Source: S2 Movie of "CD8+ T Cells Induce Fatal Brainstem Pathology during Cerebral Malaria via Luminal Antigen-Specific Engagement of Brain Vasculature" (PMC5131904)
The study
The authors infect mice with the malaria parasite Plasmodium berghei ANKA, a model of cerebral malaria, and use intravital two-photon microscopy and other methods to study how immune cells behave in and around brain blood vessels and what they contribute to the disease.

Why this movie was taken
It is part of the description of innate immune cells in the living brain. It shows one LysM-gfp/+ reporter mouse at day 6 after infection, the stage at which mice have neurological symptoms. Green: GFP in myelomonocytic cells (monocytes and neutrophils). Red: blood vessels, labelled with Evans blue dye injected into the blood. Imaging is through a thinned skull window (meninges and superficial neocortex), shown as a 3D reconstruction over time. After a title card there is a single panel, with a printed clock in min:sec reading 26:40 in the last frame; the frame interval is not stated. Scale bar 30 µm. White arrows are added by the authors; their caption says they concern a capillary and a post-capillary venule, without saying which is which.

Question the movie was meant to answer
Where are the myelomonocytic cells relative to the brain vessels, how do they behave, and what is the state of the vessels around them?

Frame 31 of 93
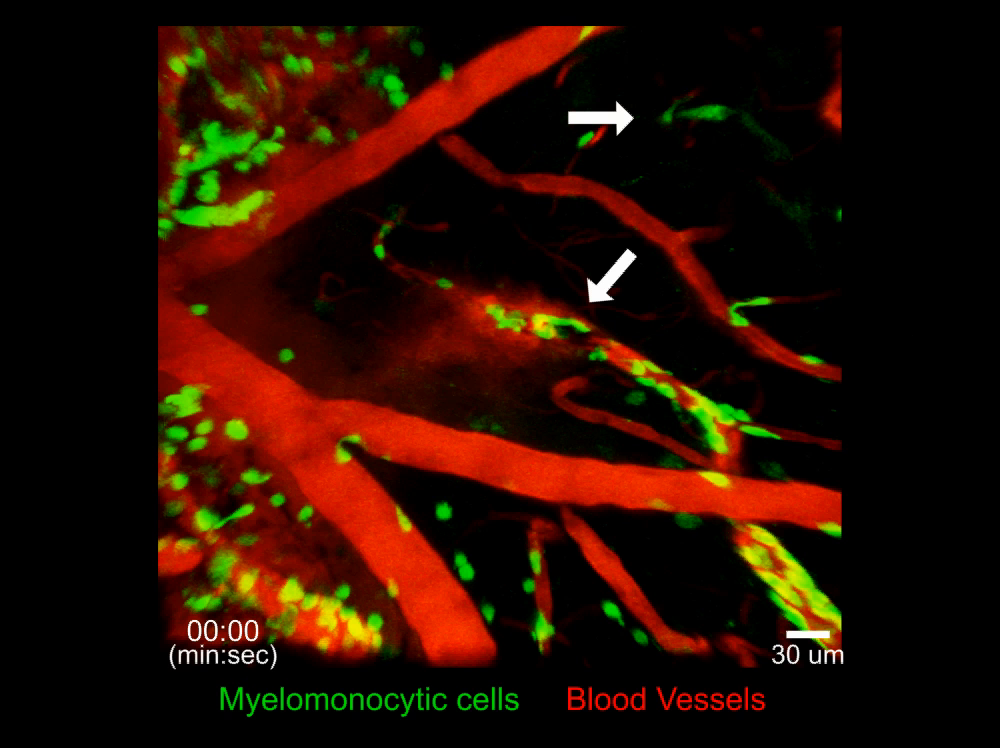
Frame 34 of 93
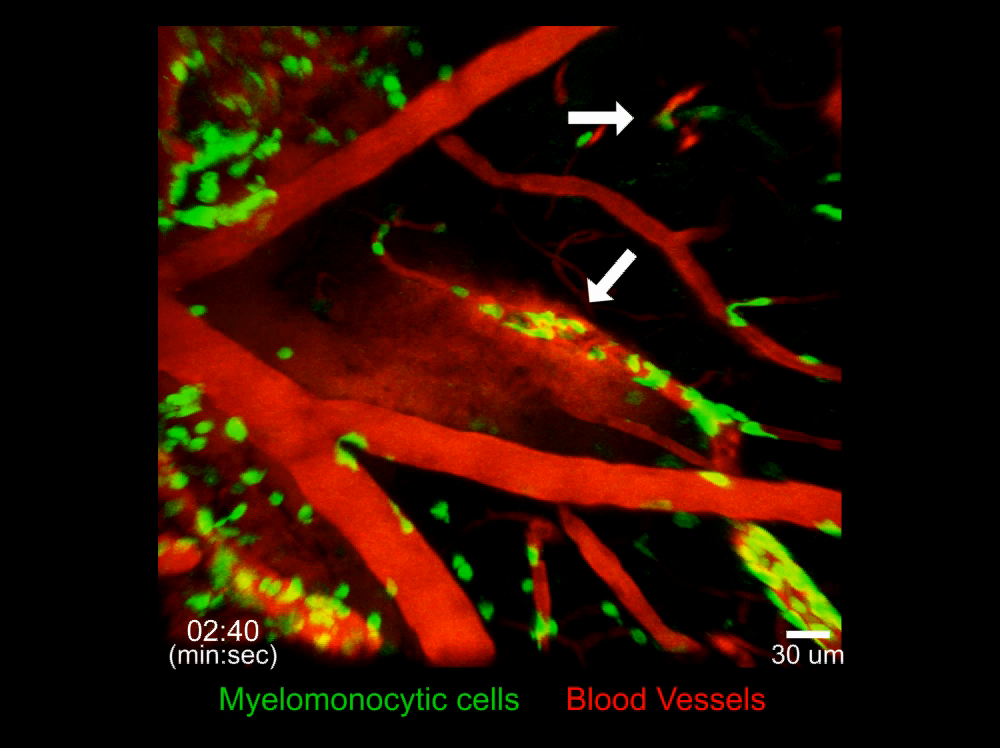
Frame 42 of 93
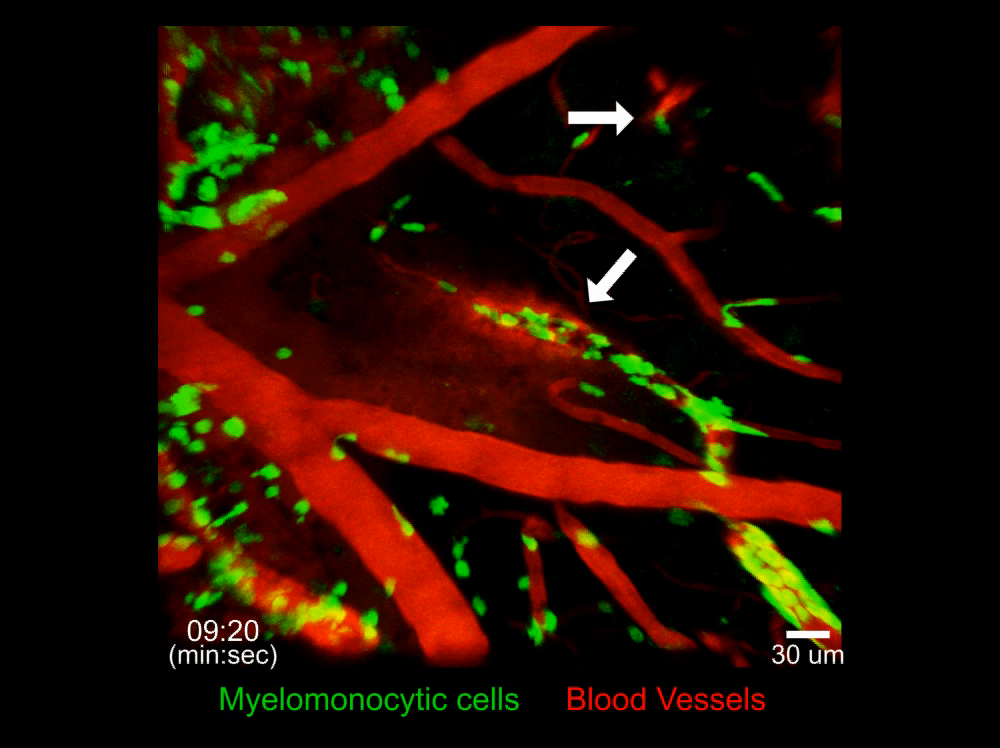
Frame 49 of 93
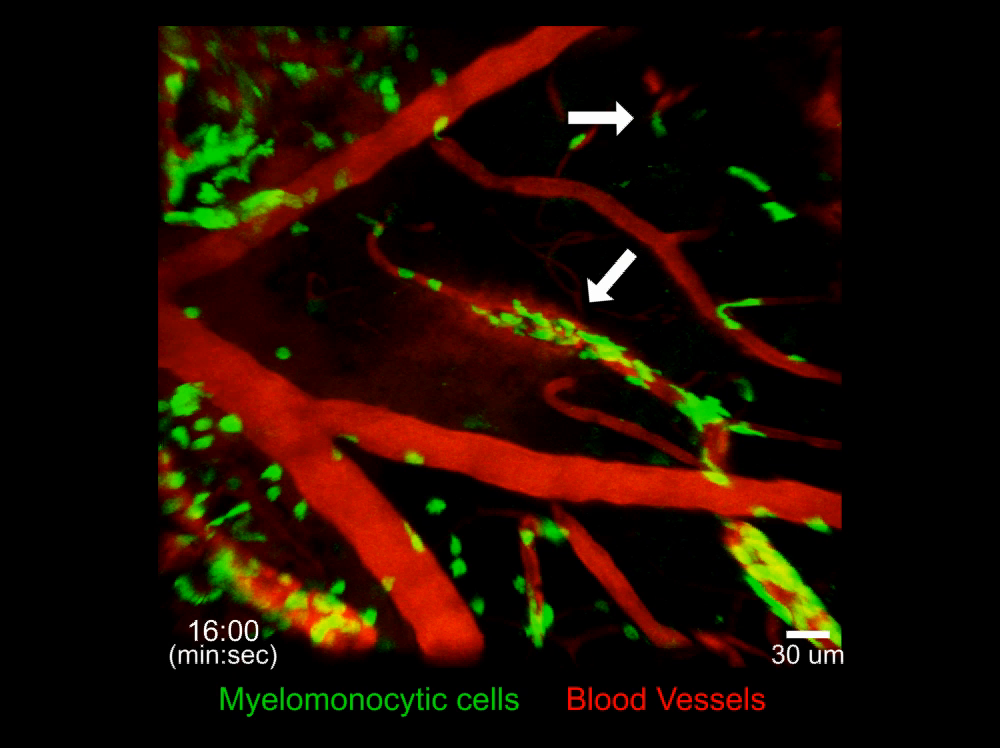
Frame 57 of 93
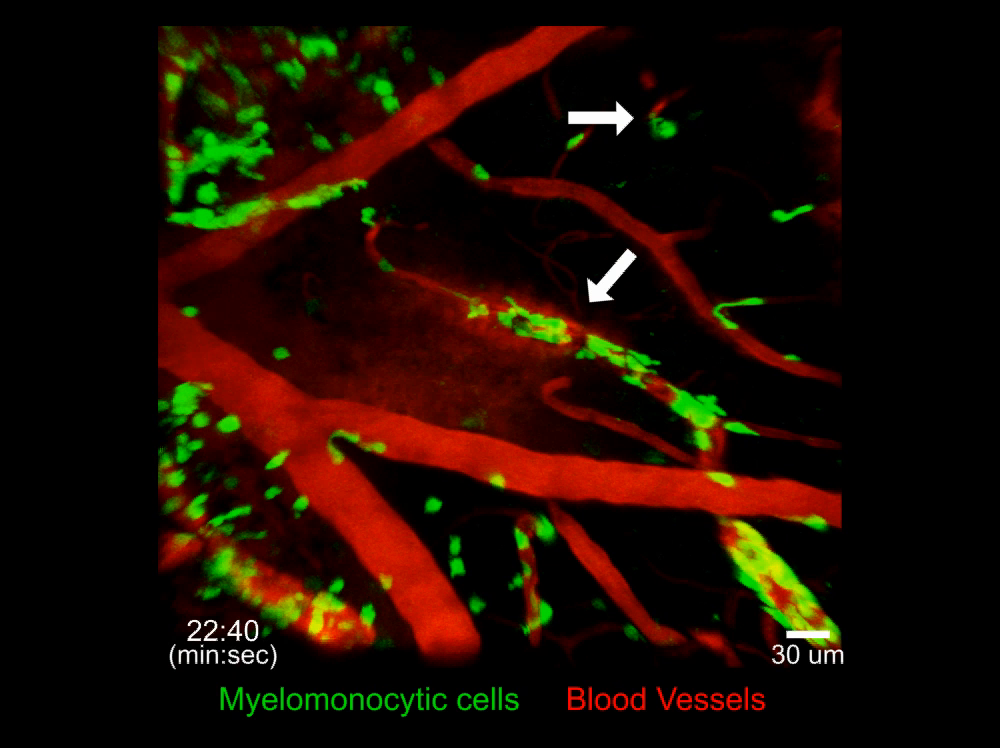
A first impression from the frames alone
Extravascular dye haze comes in two waves and peaks away from the cell cluster. Frames show: haze near the venule's cell cluster at 00:00 becomes a broad bright patch toward the large vessel at 01:20, evens out by 02:40, falls to a low near 13:20, and is raised again from about 17:20 to 22:40. Large vessels do not brighten with it. Inference: simple diffusion from the venule should give a steady gradient from its wall, so leaked plasma may be moved along a meningeal or perivascular compartment, leak in pulses, or have a second, unseen source. Repacking of cells in the venule could gate the pulses, but the timing match is loose.

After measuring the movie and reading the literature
Brain vessel leak comes in repeated bursts
In one mouse with cerebral malaria, dye leaking at the brain surface did not build up steadily but surged three times in about 27 minutes, each time refilling the same spot beside a large vessel and then fading within minutes.

In mice with cerebral malaria, brain venules packed with immune cells leak plasma. Is the leak a steady seep, and does dye reach the tissue only from the packed venule? This is one field of one mouse, seen as a projection without depth, and no other movie opened clearly repeats it (0 of 5).

In this field the leak comes and goes. There are 21 time points 80 s apart; the one stamped 26:40 belongs before 00:00. Haze between venule and vessel fork rises three times, not two: at 1:20, at 5:20 after a dip, and at 17:20 after a low at 13:20. In all three a patch beside the fork vessel brightens, by 117, 64 and 62 grey levels. These are its three largest steps, and exceed every one of 152 control tiles at those times, though one control tile steps 53 at another time. Large vessels only fade and landmarks outside the haze hold steady. Against this, a capillary inside the haze looks least like itself at waves 1 and 3 in the raw image, and still dips at wave 3 after the haze is filtered out, so a local tissue shift is not fully excluded.

The patch lies 89 µm from the venule axis and 14 µm from the large vessel. A second patch, beside the lower venule, joins two of three rises. The venule rim stays brighter in the profile, so the distant patch is a second maximum. Diffusion in the plane from the venule alone fails for both steps simulated: it overfills the tissue between. Blobs midway before waves 1 and 3 favour transport; closeness to the large vessel favours a local source. The movie cannot decide, and the cause of the pulses is untested. Cell packing as the gate has only modest, uncorrected correlations. A deep capillary burst coincides with wave 2, once.

The paper reports leakage near these cells and fixed meningeal leak in Fig 1A; none of the seven figures opened shows leak kinetics. Repeated transient leak at one site is already known from inflamed muscle venules in the same reporter strain. Cerebral malaria imaging papers show venular leak, without pulses in the passages read. This is a new case of a known kind; what is left as new is the remote, refilled patch.

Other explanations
1. Focus or z-shift: outside landmarks stable at all three rises, patches behave differently. The in-haze capillary dips (raw 0.71, 0.62; high-pass 0.81 at wave 3) leave a local tissue shift possible. About 12% as main cause.
2. Movement of one leaked pool along a perivascular or subarachnoid compartment: supported by a blob midway one frame before waves 1 and 3 and by near-venule falls as distal haze rises at 1:20 and 5:20. Not separable from a second source; about 25-30% overall.
3. Simple in-plane diffusion from the venule: fails in both steps simulated, 2 of 2 (waves 1 and 3; wave 2 not simulated). About 5-10% because depth is unknown.
4. Gating by cell packing: best rho 0.50 and 0.54 among ten region/lag combinations, uncorrected; upstream capillary brightness rho -0.05; lower-venule brightness rho 0.49, p 0.03 uncorrected and open to contamination by haze. Not supported, not excluded.
5. Shared trigger (pressure, breathing) or laser-induced leak: one coincidence at 5:20 only; untested.
6. Display artefact: one misplaced frame (26:40); it does not make the three rises.

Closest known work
Nearest, opened: PMC5976979. Two-photon imaging of cremaster venules in LysM-GFP mice with fMLP: leakage is transient, local, 'a discontinuous event', repeating at one site, two events in 16 min. Same: repeated bursts at a fixed place with myeloid cells present. Left as new: brain surface in cerebral malaria, and a refilled patch 89 µm from the packed venule.
Opened: PMC4256476, Evans blue leaks from postcapillary venules into perivascular space and parenchyma, venous flow restricted. PMC3486917, venules but not capillaries leak across the perivascular space. PMC4102563, monocyte behaviour. None describes pulses in the passages read.
Abstract only: PMC11291892, perivascular spaces of pial arteries and veins.
Tumour 'vascular bursts' are recalled; the search did not return that paper.

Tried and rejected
Cell packing or upstream plugging as the gate: no convincing correlation. Whole-field focus change: outside landmarks stable, although an in-haze capillary dips at waves 1 and 3. Vessel dye concentration: fades smoothly. In-plane diffusion from the venule: fails. The 26:40 frame as a late rise: misplaced. Spreading depolarization as a shared trigger: one search, nothing relevant. Repeat in S6: not clear.

